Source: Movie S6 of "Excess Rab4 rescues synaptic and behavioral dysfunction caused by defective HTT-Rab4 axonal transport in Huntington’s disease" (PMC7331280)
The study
The authors use living Drosophila larvae, mouse brain extracts and human neurons made from stem cells to ask which vesicles and cargoes the Huntington's disease protein huntingtin (HTT) is found with during transport along axons.

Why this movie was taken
It is one of a set of two-colour movies pairing HTT or Rab4 with candidate vesicle proteins. A dissected, unfixed third-instar larva expresses non-pathogenic human HTT with 15 glutamines tagged with mRFP (HTT15Q-mRFP, red) and the synaptic vesicle protein synaptobrevin tagged with GFP (nSyb-GFP, green) in its neurons. The view is a single merged panel of axons in the mid-region of the larva; overlapping red and green appear yellow. Both colours were recorded at the same time through a beam splitter, 150 frames at 500 ms exposure (about 75 s if frames are continuous). There is no clock; a white scale bar has no printed length, and the direction of cell bodies and synapses is not marked. The yellow arrow was added by the authors.

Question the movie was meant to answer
How do the HTT and synaptobrevin signals behave in living axons, and do they move together or separately?

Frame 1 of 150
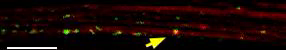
These are axons running side by side in a larval nerve, the long supply lines between neuron cell bodies and distant synapses. In fly axons generally, microtubules point their plus ends toward the synapse, so kinesins haul cargo outward and dynein hauls it back. Synaptobrevin is a v-SNARE anchored in vesicle membrane, so nSyb-GFP puncta should report synaptic vesicle precursors or other membranes carrying it. HTT has no membrane-spanning anchor; other work shows it associates with vesicles and links them to motors through partners such as HAP1. HTT15Q, with its short glutamine tract, stands in for the normal protein. The test is whether the two proteins travel on the same carriers.

At this moment HTT15Q-mRFP fills several parallel axons as continuous streaks, probably a soluble pool plus unresolved small carriers. nSyb is instead concentrated in discrete puncta, many lined up along one axon or a few adjacent ones. The composition is mixed: one large punctum is mostly nSyb, while others, including the HTT-rich one at the authors' arrow, contain both signals. Overlap in one frame could also come from neighbouring vesicles too close to resolve, or from stalled clusters; shared movement would be much stronger evidence for a common carrier.

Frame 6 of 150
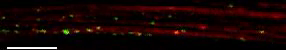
Motors are carrying nSyb membranes both ways along these axons while other cargo stays parked. In about 2.5 s, several puncta move one way, including one in a middle axon that covers roughly a quarter of the scale bar. Two others move the opposite way and then slow almost to a stop. Steady travel along the axon suggests kinesin and dynein rather than diffusion, though the unmarked polarity prevents assigning either direction to a motor.

The authors' punctum separates: a small, mainly nSyb-bearing punctum moves off along the axon, leaving a nearly stationary HTT-rich spot with less nSyb. Its initial overlap was therefore at least partly separable, perhaps a vesicle passing or leaving an HTT-rich cluster; fission of one carrier is also possible.

Some moving puncta still show both signals, consistent with shared carriers, but their mixture flickers. The large nSyb punctum and an HTT-rich one in a neighbouring axon do not travel, so neither marker guarantees movement.

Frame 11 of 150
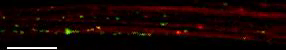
Two carriers in the lowest axon appear to meet and pass, showing opposite transport within the same narrow tract. A punctum carrying both HTT and nSyb creeps at first, then speeds up, while a mainly nSyb punctum waits just ahead and then heads back. They overlap briefly and emerge on opposite sides, the first still rich in both signals. That persistence favours HTT and synaptobrevin sharing a carrier, although exchange of material during the unresolved overlap is possible.

In the middle axon, another mixed punctum nearly pauses, then resumes its run, covering about a quarter of the scale bar. Such stop-and-go travel probably reflects motors detaching, re-engaging or meeting obstacles. Other nSyb puncta move both ways more steadily.

The nSyb punctum that left the authors' HTT-rich spot has almost stalled beside it. The HTT-rich spot in the neighbouring axon, earlier called stationary, may be creeping slowly the opposite way, so it is not firmly anchored.

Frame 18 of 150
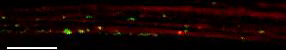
Motors keep individual carriers on different schedules, even within one nerve. In the middle axon, the mixed punctum that had resumed its run now travels for the whole 3.5 s, covering nearly half the scale bar. It passes alongside the authors' HTT-rich spot, apparently in the neighbouring track, without visibly dislodging it. Its HTT contribution flickers, so a shared carrier is plausible but not secure.

Higher in the nerve, a mainly nSyb punctum runs the same way and then slows, while another stalls after an early advance. A faint carrier near the upper edge goes the opposite way, pausing before it resumes. In the lowest axon, the mixed punctum that had just passed another carrier holds nearly still. nSyb puncta crowd around it for about 2 s, then most of the nSyb drops behind and an HTT-rich spot is left. That weakens the idea that its two signals were fixed to one carrier.

The authors' HTT-rich spot and its nSyb neighbour stay almost parked. The other HTT-rich spot weakens but barely travels, so its brief slow creep has stopped; its dimming could be dispersal or loss of focus.

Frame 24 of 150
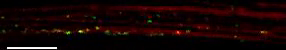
Kinesin- or dynein-driven runs are restarting here while parked membrane clusters begin to change. High in the nerve, a mainly nSyb carrier resumes a steady run covering over a third of the scale bar in 3 s, with little HTT visible on it. HTT enough to detect is therefore probably not needed on every moving nSyb carrier, though a few HTT molecules could escape detection. The nSyb punctum behind it, earlier stalled, starts to edge the same way.

The mixed carrier that passed the authors' spot runs on until it overlaps the other HTT-rich spot; afterward only faint mixed puncta remain, so I cannot tell passing from capture. In the lowest axon, a mixed punctum creeps the opposite way, while a nearby nSyb punctum barely moves.

The large nSyb cluster shrinks and dims abruptly as mixed signal appears beside it, suggesting partial dispersal or departing vesicles, though focus drift is possible. The authors' HTT-rich spot stays essentially parked.

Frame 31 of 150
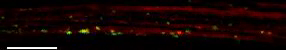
Kinesin and dynein are working in opposite directions at once in neighbouring tracks, and two HTT spots now travel with no nSyb detected. In mid-nerve, the mainly nSyb carrier continues its run, covering over a third of the scale bar in 3.5 s while slowing. A fainter nSyb carrier just above heads the opposite way. As the first slows, a faint mixed punctum is left behind, either a vesicle being passed or one shed by the carrier.

An HTT-only spot runs over a third of the bar in mid-nerve. In the lowest axon, the HTT-rich spot left after the earlier crowding turns back and covers about a quarter of the bar. HTT is therefore probably carried on something other than nSyb vesicles here.

A faint mixed carrier in the lowest axon runs toward the authors' HTT-rich spot and ends just beside it. The carrier that had overlapped the neighbouring HTT-rich spot emerges on its far side, leaving that HTT in place, so it was passing. Near the far end, a spot that looked shared resolves into a parked mixed punctum and a more HTT-rich one creeping away. Two parked mixed clusters blend into a larger one, probably crowding rather than proven fusion.

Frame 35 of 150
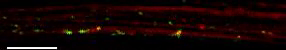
The authors' HTT-rich spot behaves like a place where membrane carriers gather. Mixed puncta that had been lagging behind in its tract close in over about 1 s and blend with the spot, while an nSyb punctum on its other side also disappears from view, perhaps drawn in. The spot barely moves but changes from HTT-dominated to strongly mixed, so its co-localization arises by arrival. Local crowding explains this at least as well as fusion or a shared carrier; whether the signals leave together will be the better test.

The enlarged parked cluster meanwhile resolves again into an nSyb-rich body and a smaller mixed punctum, supporting crowding rather than fusion there.

In mid-nerve, the nSyb carrier that had run so far almost stops, advancing only about a twentieth of the scale bar in 2 s. A second nSyb carrier well behind it moves about twice as far the same way, and another above them runs about a sixth of the bar in the opposite direction. In a neighbouring axon, HTT sharpens into a compact, nearly stationary spot with little nSyb, so HTT can concentrate without detectable synaptobrevin.

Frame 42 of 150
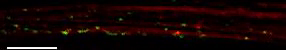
The membrane gathering at the authors' HTT-rich spot was brief. Within about 2 s most of the nSyb leaves, while a compact HTT focus stays put. A mixed punctum emerges on one side and runs off along the lowest tract, covering roughly a quarter of the scale bar in 1.5 s. A fainter one moves away on the opposite side, and an nSyb punctum lingers alongside. So HTT and synaptobrevin do not leave as one unit, and my "gathering place" now looks more like carriers crowding past a parked HTT pool. The runner's mixed signal still allows some HTT to travel with it.

The nSyb carrier that has run since early in the movie restarts after its near-stop. It covers about a quarter of the bar in 3.5 s and closes on the HTT-rich spot in the neighbouring axon. It looks a little more mixed, either from HTT on the carrier or from the axon's HTT background. The second nSyb carrier behind it, still in mid-nerve, runs about a quarter of the bar and then stalls, while the oppositely moving one slows. Toward the far end, a mixed punctum steps forward, parks for over 2 s, then steps again the same way, probably as its motors re-engage.

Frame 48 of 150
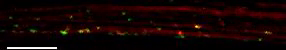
The nSyb carrier followed since the start now brings its membrane onto the parked, HTT-rich spot in the neighbouring axon. Its motors carry it steadily for 3 s, covering about a quarter of the scale bar, while the spot holds still. They overlap only at the end, when the combined signal turns strongly mixed. This again produces co-localization by arrival. The carrier looked partly mixed during its approach, so some HTT may ride with it, but whether it is captured, fuses or passes is still open.

In the lowest tract, the runner from the authors' spot has almost stopped, creeping less than a tenth of the bar, and looks more HTT-rich. Farther along the same tract, another punctum covers about a quarter of the bar and becomes nSyb-dominated.

The second mid-nerve nSyb carrier restarts and accelerates, probably through motor re-engagement. It passes the opposite-moving carrier above without visible interaction, fitting separate tracks. The authors' HTT focus and its nSyb neighbour barely shift, so HTT there remains largely unmoved by passing traffic.

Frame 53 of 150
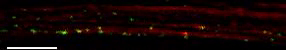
Motors may now be engaging the HTT foci that had looked parked. The authors' HTT-rich spot barely shifts for about 1 s, then creeps roughly a tenth of the scale bar along its axon. That revises my view of it as an immobile pool. Its nSyb neighbour edges the same way, but the spot gains on it, so they do not behave as one rigid carrier.

In the neighbouring axon, the mixed punctum formed when nSyb reached the HTT-rich spot advances a similar distance, more steadily. Both signals go together at first, favouring capture or shared transport over simple passing, but the punctum then dims and breaks up, with HTT trailing, so the association is not secure. The large nSyb cluster stays put, arguing against whole-nerve drift.

A mixed carrier between these sites moves oppositely, then stalls, while the mid-nerve nSyb carrier halts again. Near the far end, a mainly nSyb punctum covers about a quarter of the scale bar before slowing.

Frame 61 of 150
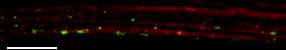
HTT and nSyb come apart at both HTT-rich spots. In the neighbouring axon, the nSyb-bearing punctum pulls clear within about 1.5 s and accelerates, covering nearly a third of the scale bar in 4 s, while most HTT stays near the original site and fades. This reverses my leaning toward capture: the carrier was mostly passing, though its faint mixed signal could include some HTT.

At the authors' spot, an nSyb punctum departs, runs about a quarter of the scale bar and stalls. The HTT focus holds still for 2.5 s, then creeps about a tenth of the bar the opposite way. Opposite motion argues against one carrier; the HTT may have its own weakly engaged motors or ride membranes lacking detectable nSyb.

Elsewhere, overlap again forms by encounter. In the lowest axon, a mixed punctum advances into a nearly parked one. Near the far end, another leaves a pause and blends with an nSyb punctum. The mid-nerve nSyb carrier remains stalled, so nSyb-bearing membrane alone does not ensure movement.

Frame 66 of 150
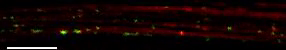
HTT makes up most of one faint moving carrier near the far end. It covers about a third of the scale bar in 2.5 s and slows beside the nSyb puncta there, where the signals overlap. If this is one object throughout, HTT can be transported without much detectable nSyb, so HTT foci are not always parked.

Elsewhere, crowded cargo is rearranged. Beside the large nSyb punctum, an HTT-rich spot waits next to an nSyb-rich body for about 1.5 s, then moves onto it in the last second, so their overlap again forms by arrival. A small mixed punctum leaves the other way at about the same time. In the lowest axon, a mixed punctum slows and stretches into an nSyb-rich rear and a paler mixed front.

The carrier that passed the neighbouring HTT-rich spot runs another quarter of the bar, leaving most HTT behind and further supporting passing. The nSyb punctum from the authors' spot restarts, probably as motors re-engage, while that HTT focus makes one small step and parks.

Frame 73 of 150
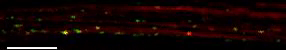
Motors send HTT and nSyb past each other in several axons at once. In the lowest axon, the HTT-rich spot that had moved onto the nSyb-rich body comes out on its far side and reaches the large nSyb cluster, which suddenly looks mixed. High in the nerve, an HTT-only spot meets an nSyb carrier head-on. They overlap for about a second in a bright mixed spot, and both continue, each in its own direction and with its own signal.

In the lowest axon, the stretched punctum resolves into several carriers. An nSyb-bearing one runs back, another stays behind, and an nSyb-rich one moves on by about a third of the scale bar, so it was probably several vesicles. The returning carrier meets another coming from the cluster region, and they appear to pass.

The authors' HTT-rich spot waits about 1.5 s, then creeps roughly a seventh of the bar in 2 s while remaining HTT-dominated. The neighbouring HTT-rich spot creeps a similar distance the same way. Two puncta in other tracks drift the opposite way, so this is not tissue drift; weak motor engagement is more likely. The mid-nerve nSyb carrier remains stalled.

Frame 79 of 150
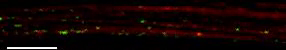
Motors now seem to engage the authors' HTT focus more firmly. It barely moves for 1.5 s, then runs about a sixth of the scale bar over the next 1.5 s, its most sustained advance in some time. As it speeds up, its signal shifts from HTT-dominated to more mixed. This is one of the better hints here that HTT moves with nSyb-bearing membrane, perhaps because a vesicle joined it, though a closely travelling neighbour could look similar.

In the lowest axon, HTT parts from the large nSyb cluster. The HTT-rich spot that had just reached it emerges on the far side and runs about half the bar in 3 s, while the nSyb cluster stays parked. Its brief mixed appearance came from a passing HTT carrier, not from a lasting association.

In a neighbouring axon, a mixed punctum pauses and then starts the opposite way, so the nerve is not simply drifting. Higher up, an nSyb carrier covers nearly half the bar and an HTT-only spot about a quarter, both the same way, while another nSyb carrier comes toward them. The mid-nerve nSyb carrier creeps about a tenth of the bar and stalls again.

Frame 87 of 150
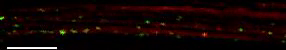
The motors on the authors' HTT focus apparently disengage. It advances about a tenth of the scale bar in the first 2 s, slowing as it goes, then parks. Its signal stays mixed during the advance but becomes more HTT-dominated as it stops, so the earlier hint of riding with nSyb membrane survives only for the run itself; a companion vesicle or flicker remains possible.

In the neighbouring track, a pale mixed carrier emerges near a parked nSyb punctum and covers about half the bar in 2.5 s. It meets a dim HTT-rich punctum creeping the opposite way, and they separate within about 1 s. This looks like passing, with no visible transfer of most HTT.

In the lowest axon, an HTT-rich punctum beside a mixed one moves off by about a quarter of the bar in 2 s, then fades from view. The mixed one stays, further evidence that HTT can travel with little detectable nSyb. The mid-nerve nSyb carrier only begins to edge forward in the last 1.5 s.

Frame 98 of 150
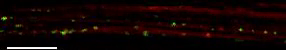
Motors on the mid-nerve nSyb carrier have fully re-engaged after some 15 s of mostly stalling. It covers about half the scale bar in 5.5 s at a fairly even pace, slowing only in the last second, so its long pause was reversible. Its signal flickers between nSyb-dominated and mixed, so it may carry some HTT, but not demonstrably.

Just above, another nSyb-bearing carrier runs the opposite way for nearly half the bar. The two pass midway without visibly slowing, which fits separate tracks. Ahead of them, a pale mixed punctum runs quickly for about 2 s, meets another coming the opposite way, and their signals blend; the punctum seen afterward only creeps, but which one it is remains unclear.

The authors' HTT focus creeps less than a tenth of the bar and stays HTT-dominated, so lasting association with nSyb membrane gains no support. In the lowest axon, mixed puncta crowd the bright nSyb cluster, then partly resolve again. Near the far end, an nSyb-bearing punctum arrives and parks.

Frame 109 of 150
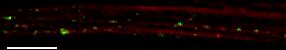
Motors move the authors' HTT-rich focus again, in steps: it advances for a second, nearly rests, advances once more, then slows and dims, gaining about a fifth of the scale bar. It stays HTT-dominated, so this run again occurs without much detectable nSyb, though a little may be missed.

In the next track, a pale carrier rests, then runs the opposite way. It briefly overlaps another punctum before two objects are resolved again, probably passing.

A different pale carrier travels that same way for nearly a whole scale bar in 4.5 s, among the longest runs so far, passing parked puncta without stopping. It clearly carries nSyb, but its HTT does not rise measurably above the axon's own HTT. Its pale look probably comes from small spots losing colour in this compressed movie, so it is not good evidence for a shared carrier.

The mid-nerve nSyb carrier has apparently stalled once more, edging forward only in the last second. Near the far end, a mixed punctum reverses after an initial pause, perhaps through a switch in dominant motor. The large nSyb cluster becomes more compact but stays put.

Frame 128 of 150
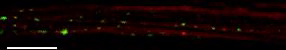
The authors' HTT focus reverses and makes its longest run so far. It turns back at the start of this interval and covers some two-thirds of the scale bar in about 8 s, then almost rests for the last 1.5 s. Dynein taking over from kinesin, or the reverse, would explain this, but the unmarked polarity leaves open which. About 2.5 s into the run it meets a small carrier coming the other way and looks mixed for some 2-3 s. It is HTT-dominated before and after, so sustained HTT transport in either direction does not depend on much detectable nSyb.

In a neighbouring axon, a mixed-looking carrier waits, then runs the same way at a steady pace for most of a scale bar. It overlaps first the parked nSyb punctum, then the parked HTT-rich spot, and leaves both in place, so these encounters look like passing rather than capture. Another pale carrier covers about one and a half bars. It carries nSyb but no HTT measurable above the axon, so it does not add support for a shared carrier.

Two puncta creep the opposite way and the large nSyb cluster stays put, ruling out nerve drift.

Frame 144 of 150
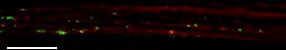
The authors' HTT focus was only pausing: its motors re-engage, and it continues back the way it came, covering about a quarter of the scale bar in 4 s. It then parks for the last 4 s close to where it started the movie. It gains some nSyb signal as it stops among other puncta but stays HTT-dominated. That weak nSyb persists through the pause, so a neighbouring vesicle or a small amount of attached nSyb membrane could explain it. Its low nSyb during most of the run argues against a large, stable shared carrier.

In the neighbouring axon, two mixed-looking carriers converge from opposite sides and overlap about 5.5 s in, giving a brighter, nSyb-dominated signal. Two puncta are resolved again by the end, so this is probably passing rather than fusion, though they could also have bounced apart or exchanged material.

Higher up, an nSyb-bearing carrier, if one object throughout, covers almost a scale bar, fast at first and then slower. The large nSyb cluster stays put until the last 1.5 s, then edges slightly, while mixed puncta beside it crowd into a brighter spot, again co-localization by arrival.

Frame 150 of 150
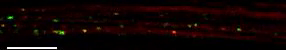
Motors are still running carriers both ways as the recording ends, and the HTT and nSyb signals still follow partly separate schedules. The authors' HTT focus stays parked for over 2 s, then edges less than a tenth of the scale bar in its original outward direction in the last two frames. It remains HTT-dominated, with a weak nSyb signal still on or beside it, so it may have a little nSyb membrane of its own.

Higher up, two pale puncta travel the same way. The rear one catches up after about 1 s, and together they cover nearly half the bar, looking more nSyb-rich. Close company in one track is likelier than proven fusion. In the lowest axon, a mixed punctum runs into the bright nSyb cluster and blends with it, again co-localization by arrival. Near the far end, another speeds up and its HTT becomes hard to detect.

Overall, some HTT probably shares nSyb carriers, but much overlap here is transient, and each signal also moves without detectable amounts of the other.

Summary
In these axons, motors move cargo both ways while other cargo waits nearby. Polarity is unmarked, so neither direction can be assigned to kinesin or dynein. nSyb marks discrete membrane carriers. HTT15Q appears as a diffuse axonal pool, compact foci and travelling spots.

The authors' HTT-rich focus barely travelled for about 33 s, while nSyb puncta left it, crowded it (about 17 s) and dispersed. It then stepped outward by about three-quarters of a scale bar (33–54 s), reversed at about 54 s, and returned nearly a full bar by 67 s. It can be followed throughout as one object and ended within a tenth of a bar of its start.

One nSyb carrier crossed about two and a half bars in 40 s. It slowed over the HTT-rich spot in the neighbouring axon (about 24–27 s), moved on, and parked for the rest of the movie. That HTT spot then crept half a bar the same way by about 47 s. A second nSyb carrier mostly stalled for about 15 s, then ran half a bar (43–48 s). The large nSyb cluster shifted only about a tenth of a bar.

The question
This movie answers the question partly. Much of the two signals moves separately. At least three HTT spots travelled about two bars or more with little or no nSyb: one in mid-nerve (frames 1–45), one in the lowest axon (frames 20–84), and one high in the nerve (frames 47–91). The last met an nSyb carrier head-on and both went on unchanged. The lowest-axon HTT spot crossed the large nSyb cluster, which looked mixed only meanwhile. Long nSyb runs (frames 98–127) carried no HTT measurable above the axon's own.

Some sharing remains likely. About a quarter of nSyb detections had at least half as much HTT signal at the same place, against 8% at displaced places along the nerve. These are detections, parked ones included, not independent carriers. A mixed punctum kept both signals through one encounter (frames 6–12), although HTT later dominated it, and the authors' focus carried more nSyb during one run (frames 77–82). Weak signals, crowding and colour loss in small spots prevent a firm shared fraction. Both colours were recorded simultaneously, so a time lag does not explain the separations.

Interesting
1. HTT travels far without nSyb, and one focus went out and back. I am confident it moved and reversed. Its carrier is unknown: another membrane, such as a Rab4 vesicle, or an assembly with its own motors. Elsewhere, fly HTT also moves both ways in rat axons, and flies lacking HTT move synaptotagmin vesicles more slowly (PMC3610688). A third vesicle marker would test which cargo it rides.

2. The neighbouring HTT spot began its creep as the nSyb carrier arrived. The timing is clear; whether contact handed it motors is a guess, since other carriers passed it without effect. Repeated encounters would have to be counted.

3. One nSyb carrier paused for about 15 s and then ran, while neighbours kept moving. This suggests local, reversible motor control rather than failing transport; the cause is unknown. In mouse axons, phosphorylated HTT recruits KIF1A to synaptic vesicle precursors (PMC10365837). Lowering HTT or either motor and measuring pause lengths would test its part here.

